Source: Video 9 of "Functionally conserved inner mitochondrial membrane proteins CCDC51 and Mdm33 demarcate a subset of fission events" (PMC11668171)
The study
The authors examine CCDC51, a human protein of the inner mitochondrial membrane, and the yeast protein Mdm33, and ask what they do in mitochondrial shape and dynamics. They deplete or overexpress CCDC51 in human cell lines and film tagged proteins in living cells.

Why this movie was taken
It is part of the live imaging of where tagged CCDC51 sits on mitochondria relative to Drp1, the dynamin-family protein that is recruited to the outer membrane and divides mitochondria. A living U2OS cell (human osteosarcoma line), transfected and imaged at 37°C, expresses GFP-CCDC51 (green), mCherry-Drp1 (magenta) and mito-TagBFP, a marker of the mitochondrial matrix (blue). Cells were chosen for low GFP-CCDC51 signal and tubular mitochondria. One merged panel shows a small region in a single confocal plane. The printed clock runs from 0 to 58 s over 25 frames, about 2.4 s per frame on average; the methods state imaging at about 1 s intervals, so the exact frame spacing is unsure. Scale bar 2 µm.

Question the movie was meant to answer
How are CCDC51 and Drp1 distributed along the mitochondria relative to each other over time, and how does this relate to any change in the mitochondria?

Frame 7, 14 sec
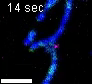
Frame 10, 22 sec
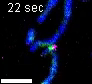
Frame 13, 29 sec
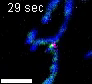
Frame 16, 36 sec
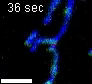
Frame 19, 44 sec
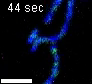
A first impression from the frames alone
Matrix-poor CCDC51 focus beside Drp1 lasts as long as the weak matrix link, and all three end together. Seen: from 22 to 34 s a strong GFP-CCDC51 focus lies beside Drp1 in a spot with little matrix marker. At 36 s CCDC51 and Drp1 are largely lost and matrix signal returns across the root. Elsewhere CCDC51 patches mostly overlie bright matrix. Established: CCDC51 is in the inner membrane and Drp1 acts on the outer membrane, so they cannot touch directly across an intact outer membrane. Inference: this may be a local state in which inner membrane is gathered or narrowed and matrix is squeezed out, coupled to the Drp1 site and reversible. Re-fusion, tilt, or matrix hidden under the overlay could look similar. It is one event.

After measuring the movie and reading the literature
Inner-membrane protein marks a thinning before mitochondria divide
In one filmed division, an inner-membrane protein gathered for about 12 seconds beside the division protein Drp1 where a mitochondrial branch looked thin, both faded together, and about ten seconds later the branch was visibly apart, which fits an ordinary division better than a reversible squeeze.

Untested first: no outer-membrane or second inner-membrane marker, raw channels or perturbation of CCDC51 or Drp1 is available for this event, so the moment of scission and any mechanism cannot be decided. What follows is one event.

At the root of the lower branch Drp1 appears at 14 s. Three frames later, at 22 s, GFP-CCDC51 condenses beside it and stays for six frames. Both fade between 34 and 36 s.

Is the focus matrix-poor? Drp1 magenta also fills the blue channel, but blue minus red cancels it, and a simulated compressed merge supports this. Matrix at the focus is 0.31-0.53 of its flanks in 6 of 6 frames, against a median of 0.88 at 63 other CCDC51 patches. The deficit is modest: pasting the foci onto event-free roots gives 0.75-0.81 on average, and the real value is below the full sham range in only 3 of 6 frames. The simulation with no deficit reads 0.73. A different unmixing removes the dip, and two other CCDC51 patches, on the bar, are equally poor. A side flap moving through the root adds doubt.

Along the root, matrix falls from 0.50-0.71 to 0.23-0.33 with the focus, returns to 0.50-0.63 at 36-44 s, and drops again as a gap opens at 46 s. The simplest account is constriction, scission near 35 s and two ends touching for about 10 s. That scission time is inferred. A reversible squeeze followed by a second break needs an extra, unseen event but is not excluded.

Repeats are thin. Of four companion movies, CCDC51 foci sit on clearly weak matrix in one (video 7, 8 of 10 sampled frames), intermittently in video 6, weakly in video 8 (4 of 15), and video 10 is too near clipping. The focus fades with the link in 1 of 4; in videos 7 and 8 it stays on a new tip, and in video 10 CCDC51 and Drp1 appear to part.

The paper presents this event as a fission in Fig. 5C and reports dispersal at fission in 18 of 28. Fig. 5B shows foci on thin matrix by eye. In Drp1-knockout cells overexpressed foci do not break the inner membrane. Reversible inner-compartment constriction before division is already described.

What is left is a timing detail, once in one cell: CCDC51 followed Drp1, and both were largely gone before visible separation.

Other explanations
1. Reversible neck, refilled when CCDC51 and Drp1 leave, then a later break without visible Drp1 (about 10%). For: matrix recovers for four frames. Against: a gap opens at the same root 10 s later with no new Drp1.
2. Tilt, focus change or a moving side structure as the main cause (about 8%). For: a dim flap in f7-9 and a stub in f10-15 sit lower-left of the root, and the stub later merges with the branch. Against: the dip starts and ends with the CCDC51 focus.
3. The matrix dip is mostly overlay, clipping or compression (about 7%). For: 3 of 6 frames lie inside the sham range at the peak; f14 is clipped; one unmixing removes the dip. Against: f10-12 are unclipped at the green peak; simulation supports blue minus red; v7 shows thin matrix at a focus in a two-colour merge.
4. CCDC51 foci exclude matrix without Drp1. Not separable in this movie; not given a separate share. For: overexpressed untagged CCDC51 foci in Fig. S3A sit beside HSP60; two bar patches here are matrix-poor without a Drp1 spot. Against: 61 of 63 other patches have ratios of about 0.5 or more; the inner membrane stays continuous at foci in Drp1-knockout cells.

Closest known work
Nearest: PMC11668171 (source paper, opened). Same: CCDC51 focus with Drp1 at this very fission, and foci dispersing at fission. Left as new: only the modest matrix reading at the focus and the roughly 10 s between protein loss and visible separation, each in one event.
PMC5472732 (passages opened). Same: repetitive, reversible constriction of the matrix/inner compartment before division. Differs: mainly neurons, potentiated by Drp1 inhibition; passages read do not mention CCDC51.
PMC4680886 (passages opened). Same: yeast relative Mdm33 aids fission; its overexpression without Dnm1 gives inner-membrane septa. Differs: yeast; no live Mdm33 focus at a constriction in those passages.
PMC11423663, PMC4755738, PMC12215465 (abstracts only, leads not tests): Atg44 with Dnm1 constrictions; Drp1 oligomers that need not lead to fission; stable Dnm1 constrictions.

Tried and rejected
Subtracting a green-to-red ghost (about 0.28 of green) before unmixing removed most of the dip. I rejected it because equal leakage into red and blue cancels in blue minus red, as the simulation supports; raw channels would settle this.
Matrix at the Drp1 peak was not used because blue clips there, in v9 and especially v10.
A second green peak inside the focus box in f15 (ratio 1.45, on the branch) was not counted as the focus.
In v6-v8 ratios are upper bounds because green ghosts into red. Values after tips separated (ratios above 1.5), and v10 after f13, were not used because tracking failed.

